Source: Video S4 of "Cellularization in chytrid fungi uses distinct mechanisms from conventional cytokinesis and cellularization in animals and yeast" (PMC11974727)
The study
The authors use live imaging, inhibitors and laser ablation to study how the chytrid fungus Spizellomyces punctatus divides a multinucleate mother cell (sporangium) into daughter cells with one nucleus each (zoospores).

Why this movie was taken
It is part of the basic description of nuclear behaviour; no drug treatment is mentioned. Nuclei carry the tagged histone H2B-tdTomato (shown green); membranes are stained with the dye FM4-64 (magenta). Two sporangia from synchronized cultures on glass are shown side by side, each with its own clock. Spinning-disk confocal time-lapse of cross-sections through the sporangium. The caption gives one image per minute. The left clock runs from 0 to 418 min and the right from 0 to 299 min, so the two panels may not advance by the same time per frame. Scale bars 5 µm, drawn at slightly different lengths in the two panels.

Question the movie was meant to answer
Where are the nuclei in the sporangium over time, and is their position related to when and where membranes form?

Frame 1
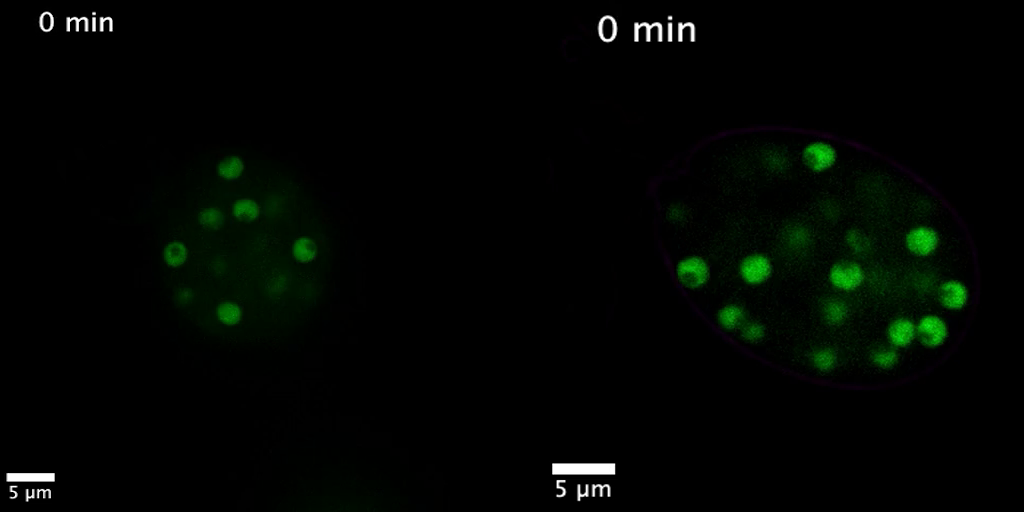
Each sporangium here is a single multinucleate cell, a coenocyte: its nuclei share one cytoplasm inside one plasma membrane and a cell wall. In *Spizellomyces*, a settled zoospore grows into a sporangium while its nuclei divide five to eight times without cytokinesis; the cytoplasm is then partitioned, with actin outlining the polygonal territories of the future zoospores (PMC7213984). Each uninucleate daughter must enclose exactly one nucleus, so nuclei have to be spaced and positioned relative to the membranes. H2B-tdTomato follows chromatin, and FM4-64 follows the plasma membrane and membrane continuous with it or taken up from it, so the movie can test whether nuclear position anticipates where membranes form.

Both sporangia are still undivided. The right one, about 27 by 20 µm, has only a faint FM4-64 outline at its surface and no detectable membrane between nuclei; the left one, about 18 µm across, shows almost no membrane signal. The nuclei are round, roughly 2.5 µm wide, and many have a chromatin-poor hollow that is probably the nucleolus, suggesting interphase rather than condensed mitotic chromosomes. They are unevenly scattered, some close to the cortex and others deep in the cytoplasm, with no regular spacing yet. Dimmer nuclei lie above or below the optical section, so these counts underestimate the total.

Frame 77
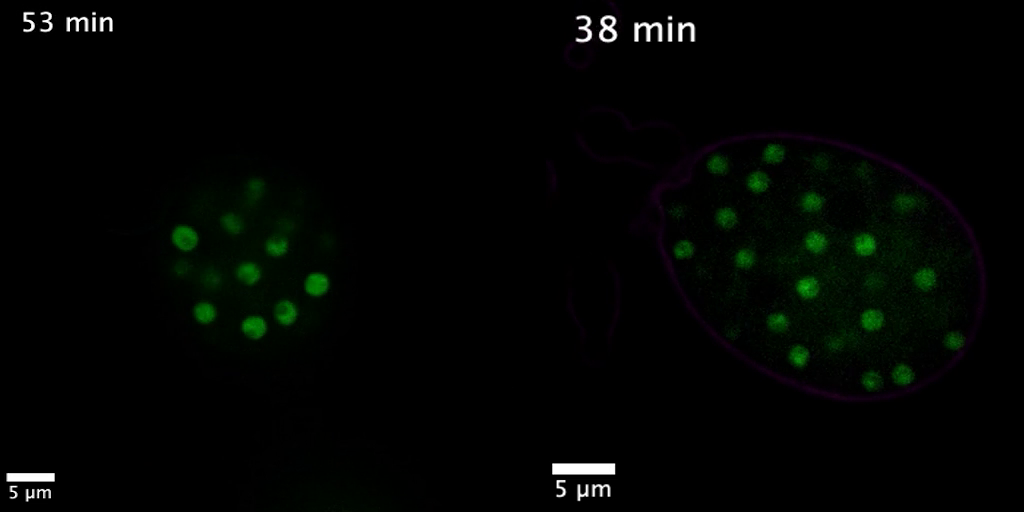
The right sporangium completes a synchronous round of nuclear division without cytokinesis. Its nuclei are round, several with a hollow, until about 30 min. Chromatin condenses and the hollows vanish at 31-32 min, many nuclei show narrow metaphase plates at 33-34 min, and by 35 min the plates have split into separate daughter masses. By 38 min roughly twenty smaller round nuclei, about 1.7 µm wide, occupy a section that held about a dozen sharp ones. Each is dimmer, consistent with daughters sharing the parental H2B. Condensation to separation takes about 4-5 min, as reported for this H2B-tagged fungus (PMC7213984). Such synchrony probably reflects cell-cycle regulators shared through common cytoplasm.

The left sporangium stays in interphase throughout. Its section always holds about eight to eleven nuclei, hollows persist from the first frames, and neither plates nor cytoplasmic H2B haze appear; brightness varies mainly as nuclei drift through the section.

FM4-64 marks the right sporangium's surface more clearly, perhaps through dye loading, but no membrane separates nuclei. The nuclei shift between cortex and interior and have not settled at the cortex, so nuclear division is still uncoupled from membrane formation.

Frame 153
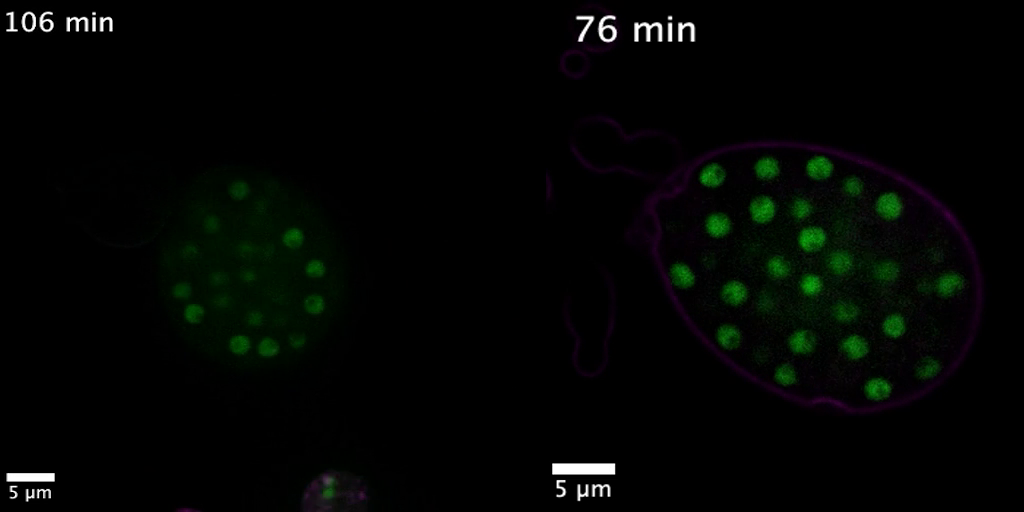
The left sporangium completes its first visible synchronous nuclear division, again without cytokinesis. Its nuclei are about 2.6 µm wide with clear hollows until 80 min. At 81 min their chromatin condenses and H2B haze rises abruptly through the cytoplasm, to at least about twice its earlier level relative to the nuclei. Short metaphase plates stand at 84 min, split by 85 min, and give smaller, dimmer, more numerous round nuclei by 88 min. The haze beginning with condensation fits H2B leaking from nuclei as their envelopes open, as described for this species (PMC7213984), and its slow decline afterwards fits re-import. No earlier division was seen, so this cycle lasts more than 80 min. By 106 min the sharpest nuclei lie in an incomplete ring about 2 µm inside the cell edge. This is no stronger than the mild peripheral bias of its nuclei before division, so it is not yet evidence of cortical docking, and no membrane surrounds any nucleus.

The right sporangium is in interphase. Its nuclei regrow from about 1.7 to 2.1 µm, brighten and regain hollows, consistent with histone import and DNA replication, and still occupy both interior and cortex. Its surface develops one small fold, perhaps an early discharge papilla, but no cleavage furrow enters between nuclei.

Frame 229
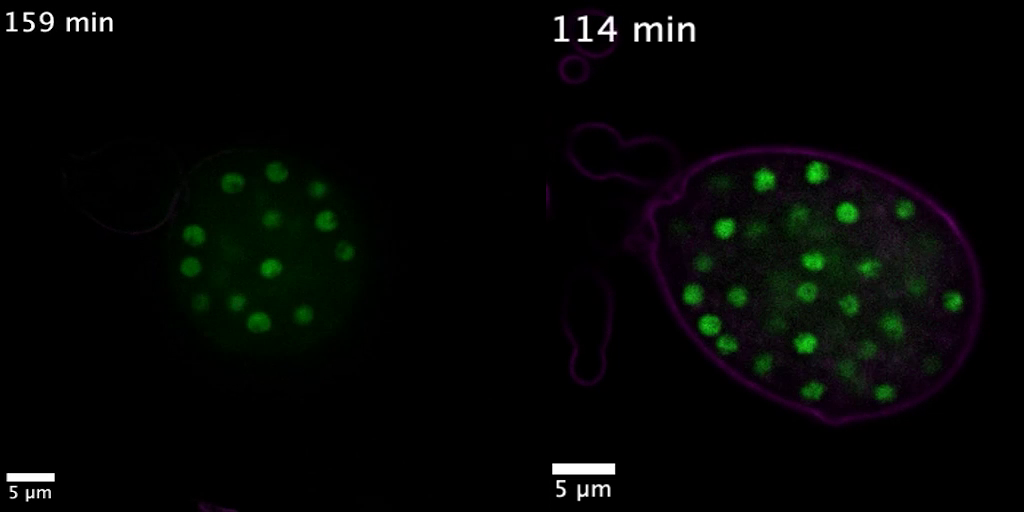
The right sporangium is starting another synchronous mitosis, still without cytokinesis. Its nuclei stay round, many with hollows, through about 111 min. By 114 min most in the section are smaller, brighter and lobed, with hollows largely lost, as expected for chromatin condensing. The same condensation occurred at about 31 min, so this cycle takes roughly 83 min, shorter than the average of about 150 min reported for this species (PMC7213984). Divided daughters are not yet resolved.

The left sporangium is in interphase: its nuclei regain size, brightness and hollows after the division near 85 min, while the cytoplasmic H2B haze declines, consistent with histone returning to nuclei. Sharp nuclei reappear in the interior from about 114 min, so the ring at 106 min was probably a chance arrangement in the section rather than cortical docking.

FM4-64 rises slightly as diffuse signal inside the right sporangium, possibly endocytosed dye or internal membrane, but outlines no nucleus. Its surface fold becomes a small outward point, compatible with an early papilla. Nuclei near the right cell's cortex are no more frequent than a random scatter would give, so nuclei remain mobile and unanchored while they still cycle.

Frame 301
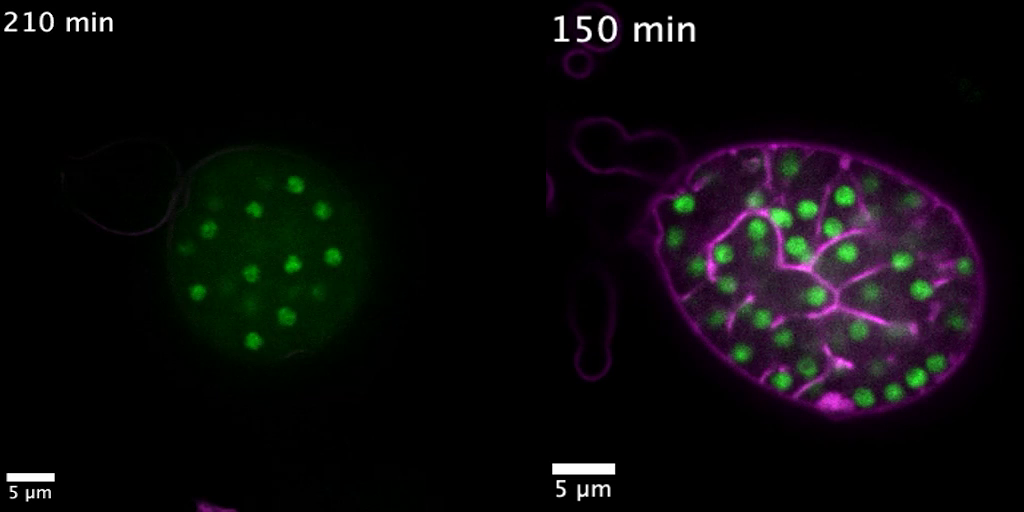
The right sporangium switches from nuclear cycling to cellularization. This mitosis is less synchronous than the last: plates stand at 116-118 min, the first split at about 118 min, others are still condensed at 120 min, and at least one nucleus in the section stays round throughout. By 126 min rounder, more numerous nuclei fill the section and FM4-64 starts to collect in cortical patches, most strongly at the pointed papilla, suggesting local membrane delivery. Over the next 10 min nuclei move outward: about two thirds lie within 3 µm of the surface at 135-138 min, against 46% for random placement. Patches and cortical nuclei therefore build up nearly together, before internal membrane exists. At 139-140 min strips of cortical FM4-64 swing inward with nuclei beside them, and by 142 min branching sheets span the interior while the cortical bias of nuclei is gone. Nuclei may be tethered to membrane through their centrosomes and carried inward; centrosomes stay on the furrows in a companion movie from the same study, but nuclei here cannot be tracked well enough to prove it. At 150 min the branches are still open.

The left sporangium stays in interphase until about 208 min; by 210 min its nuclei are compact and lobed and H2B haze rises, consistent with mitotic entry, about 130 min after its previous entry.

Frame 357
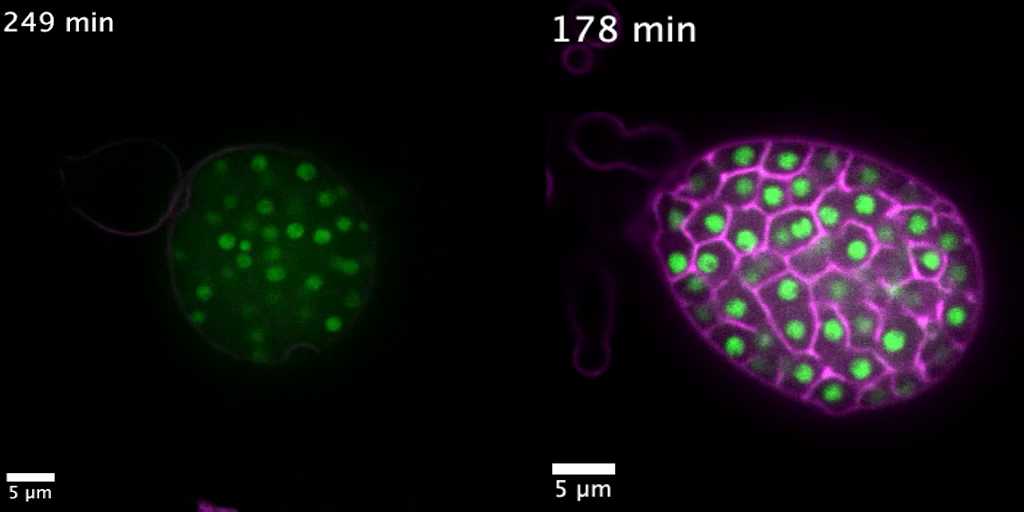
The right sporangium is turning its open membrane branches into a network that partitions the cytoplasm. Until 159 min the FM4-64 sheets are mostly sinuous, with free ends, and nuclei sit beside them. By 164 min some have joined around single nuclei, and by 178 min polygonal compartments about 3-4 µm wide fill most of the section. Many nuclei now sit well inside a compartment, perhaps balanced by cytoskeletal links to the surrounding membrane. Gaps and a few apparently shared compartments remain, so sealing is incomplete, though some boundaries may lie out of plane. Its nuclei stay round, with no further mitosis. The bright cortical patch is nearly gone by about 174 min as the network grows, so it may be a membrane store being used up.

The left sporangium divides its nuclei again: short chromatin bars, probably metaphase plates, at 212-213 min split by 214 min into smaller, more numerous daughters that are round by 217 min, about 130 min after its previous division. These nuclei then brighten but stay scattered, without internal membrane. Mitosis alone therefore does not trigger cellularization; a separate commitment step is likely.

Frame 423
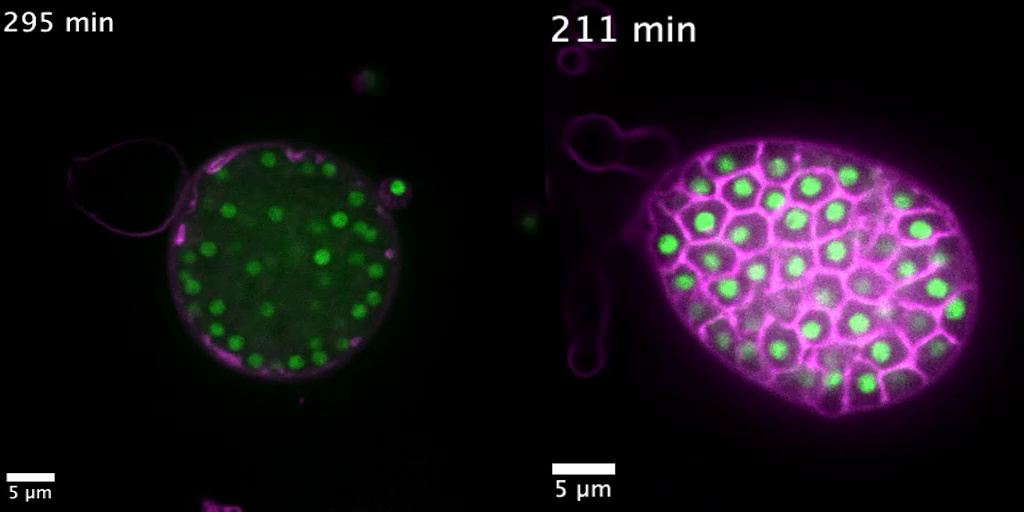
The left sporangium now makes the switch the right one made earlier: after a last mitosis it places nuclei at the cortex and gathers membrane there. This division is only partly synchronous. Its nuclei stay round until about 280 min; some then form plates at 282-285 min and divide by 287 min, while several others in the same section stay round, neither condensing nor shrinking, through 289 min. FM4-64 first collects in cortical patches at 287-291 min. From about 290 min nuclei accumulate beside the surface, and by 294-295 min over half lie within 3 µm of it, against 42% for random placement, with no internal membrane visible. This repeat strengthens the link between cortical nuclei and the start of membrane formation, although some nuclei remain inside. The previous mitosis, near 214 min, did not lead to this, so commitment probably depends on growth or a developmental signal. That interval of about 73 min, after one near 130 min, shows that cycle length varies within one cell.

The right sporangium closes most remaining gaps by about 194 min. Its polygons become more regular, mostly with one fairly central nucleus each, which fits tension balancing across shared boundaries. Diffuse FM4-64 rises later, probably from internalised dye or out-of-plane membrane.

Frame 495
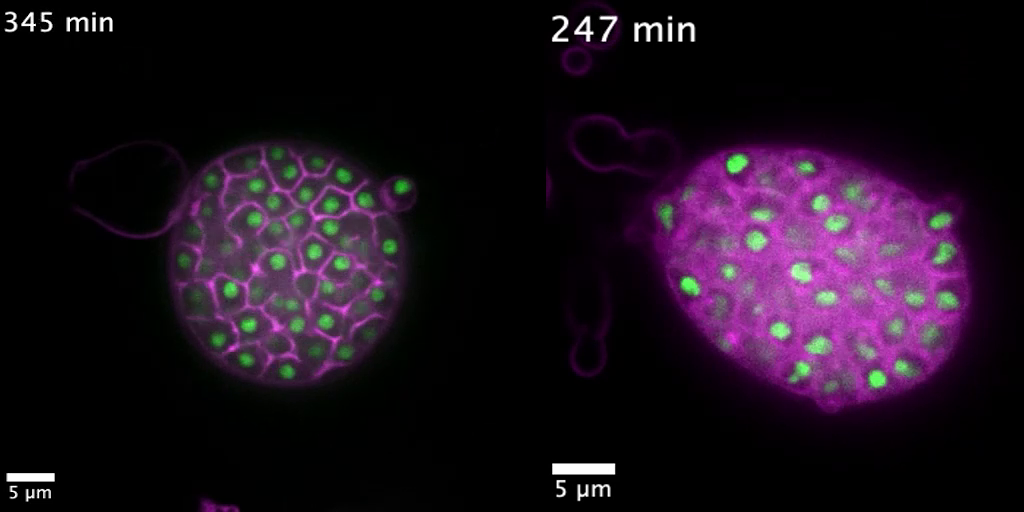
The left sporangium repeats the right one's sequence, turning cortical membrane into a partitioning network. About two thirds of its nuclei lie within 3 µm of the surface at 296-299 min; at 301 min an FM4-64 mass reaches inward from one side with nuclei beside it, and the cortical bias disappears in that same image. Branches with free ends spread through the interior by 305-320 min, lengthen between nuclei, and join into polygons by 337-345 min, most with one nucleus in section. A few gaps remain. The cortex-to-polygon transition takes about 40-50 min in both cells, and nuclei return inward just as membrane does, although this does not show which moves the other.

The right sporangium leaves the polygonal stage, probably as its daughters mature into zoospores. Nuclei become angular or elongated from about 228 min while still in place, and by 247 min the sharp shared boundaries have faded into diffuse FM4-64 and its outline has shrunk by roughly a tenth. No clear doubling of nuclei argues against mitosis; chromatin or nuclear reshaping is more likely. Daughters may be rounding and separating as boundary tension relaxes. Tubulin-labelled sporangia in a companion movie soften in the same way as long microtubule bundles, probably flagella, appear, so maturation is likelier than photodamage. One surface bulge becomes a small papilla from about 242 min, but no escaping zoospore is clearly resolved.

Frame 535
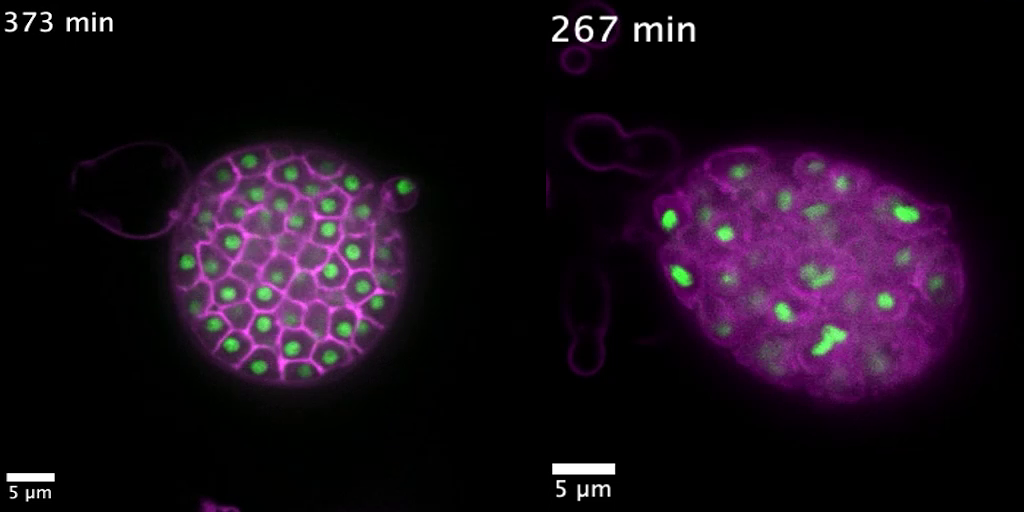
The right sporangium begins releasing its daughters, which supports maturation over photodamage. Curved FM4-64 outlines surround individual nuclei, so daughters have rounded apart instead of sharing polygonal walls. Nuclei change position so much between frames that they cannot be tracked, probably because flagellated zoospores are swimming inside the wall. At 248 min a round FM4-64 outline lies just outside the surface papilla, and at 252-255 min a cell with a bright nucleus sits there. At 261-262 min others lie outside it, one drawn out toward the papilla, and at 263 min a stretched nucleus occupies its neck, as expected of a zoospore squeezing through. Stray swimming cells pass both sporangia, so an individual outside cell may be a visitor, but the occupied neck and falling numbers show real exit: nuclei detected in the section drop from about forty near 240 min to about twenty at 267 min. Falling diffuse FM4-64 and a shrinking outline fit this loss. Nuclei are less elongated than before, and some bright, lobed or doubled ones are probably moving or touching cells.

The left sporangium closes most remaining gaps, giving regular polygons, usually with one fairly central nucleus. Apparently empty polygons probably have nuclei out of plane. Nuclei thus end centred in their compartments, having started cellularization at the cortex.

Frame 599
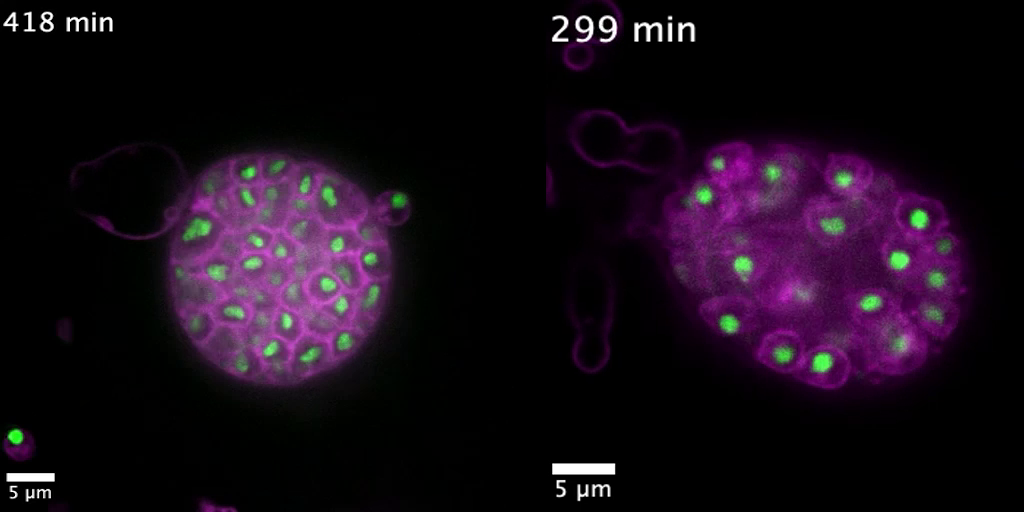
The left sporangium now enters the maturation stage that the right one reached earlier, as its daughters lose their tightly packed polygonal form. Its nuclei become slightly less round from about 390 min and some are clearly elongated by 400 min, while the shared FM4-64 boundaries are still sharp. From 402-404 min the boundaries soften, starting at one side, and by 406 min many nuclei are bar-like; by 418 min elongated nuclei lie within rounder outlines. They do not double, since the section keeps roughly the same number, so this is not mitosis. Because elongation begins while cells are still held in place, as in the right sporangium, nuclear reshaping probably is part of maturation, though motion blur may add to it later. No release is seen here; the single nucleated cell at its edge arrived before any daughters existed.

The right sporangium keeps losing daughters. Cells occupy the papilla or lie just outside it at 269, 272 and 280 min, and another with a stretched nucleus lies outside a different part of the edge at 272 min and is gone by 273. Gaps then open inside, and by 299 min the remaining daughters are distinct, rounded cells, mostly with one nucleus and many against the wall. This peripheral arrangement reflects whole cells in an emptying sporangium, unlike the earlier cortical placement of nuclei before partitioning.

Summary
Each sporangium grows as a coenocyte, cycling its nuclei without cytokinesis, then commits to partitioning its cytoplasm. In the right cell, nuclei divided at about 31-38 min and again at 114-122 min. FM4-64 collected in cortical patches from 126 min and nuclei lined the cortex by 135-138 min. Membrane swung inward at 139-140 min, branches spanned the interior by 142 min, and polygons, mostly with one nucleus each, formed at 164-194 min. From about 228 min nuclei elongated and boundaries softened. Rounded daughters then left, probably as swimming zoospores, from about 248-252 min to at least 280 min.

The left cell stayed in interphase for its first 80 min, then divided its nuclei at about 81-88, 210-217 and 282-287 min. It repeated the switch: cortical patches from 287-291 min, cortical nuclei by 295-299 min, ingrowing membrane at 301 min, polygons by 337-345 min, and softened boundaries from 402-406 min. It released no daughters on screen. Neither cell made internal membrane until after its last mitosis, and in both cells that mitosis was less synchronous than earlier ones.

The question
The movie answers partly. During cycling, nuclei in the right cell are placed no differently from chance. Just before partitioning about two thirds lie within 3 µm of the surface (135-138 min right, 46% expected; 296-299 min left, 42% expected). This bias vanishes within one to three minutes as membrane enters the interior (139-142 min right; 301 min left), and nuclei finish fairly central in polygons (178-194 min right; 345-373 min left). Position and membrane formation are therefore clearly linked in time. Cortical patches and cortical nuclei build up nearly together, so this movie gives no clear order between them. Two cells viewed in single sections, with nuclei that cannot be followed individually, cannot show whether nuclei direct the membrane, membrane carries nuclei inward, or both follow a shared cue. A companion movie of centrosomes, which stay on the furrows, makes a centrosomal tether plausible.

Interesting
1. Commitment may depend on size or development rather than mitosis alone. The left cell widened from about 18 to 25 µm, and only its last visible division led to cellularization, after cycles of about 130 and 73 min. The right cell hardly grew and committed at a broadly similar size. Confidence is low with two cells; measure volume and nuclear number in 3D across many, and vary nutrients.

2. The last mitosis was only partly synchronous in both cells: some nuclei stayed round and undivided while neighbours formed plates. Earlier rounds were tighter, and division waves of about 1 min are reported for this species (PMC7213984). Nuclei may be leaving the cycle individually as the cell commits. Confidence is moderate in one plane; follow every nucleus in 3D through the last two rounds.

3. The cortical FM4-64 patch at the right cell's papilla appeared at 126 min and was nearly gone by 174 min as the network grew, so it may be a membrane reserve. Confidence is moderate for the timing and low for the role. Photobleach or photoconvert labelled patch membrane and follow where it goes, or block secretion and endocytosis separately.

4. Nuclei became elongated or angular in both cells as polygons softened, without doubling and while still in place. This could reflect zoospore-specific chromatin packing or pull from flagellar-base microtubules. Confidence is moderate to good that it is real. Test with a nuclear-envelope marker, fast 3D imaging and brief microtubule depolymerization.

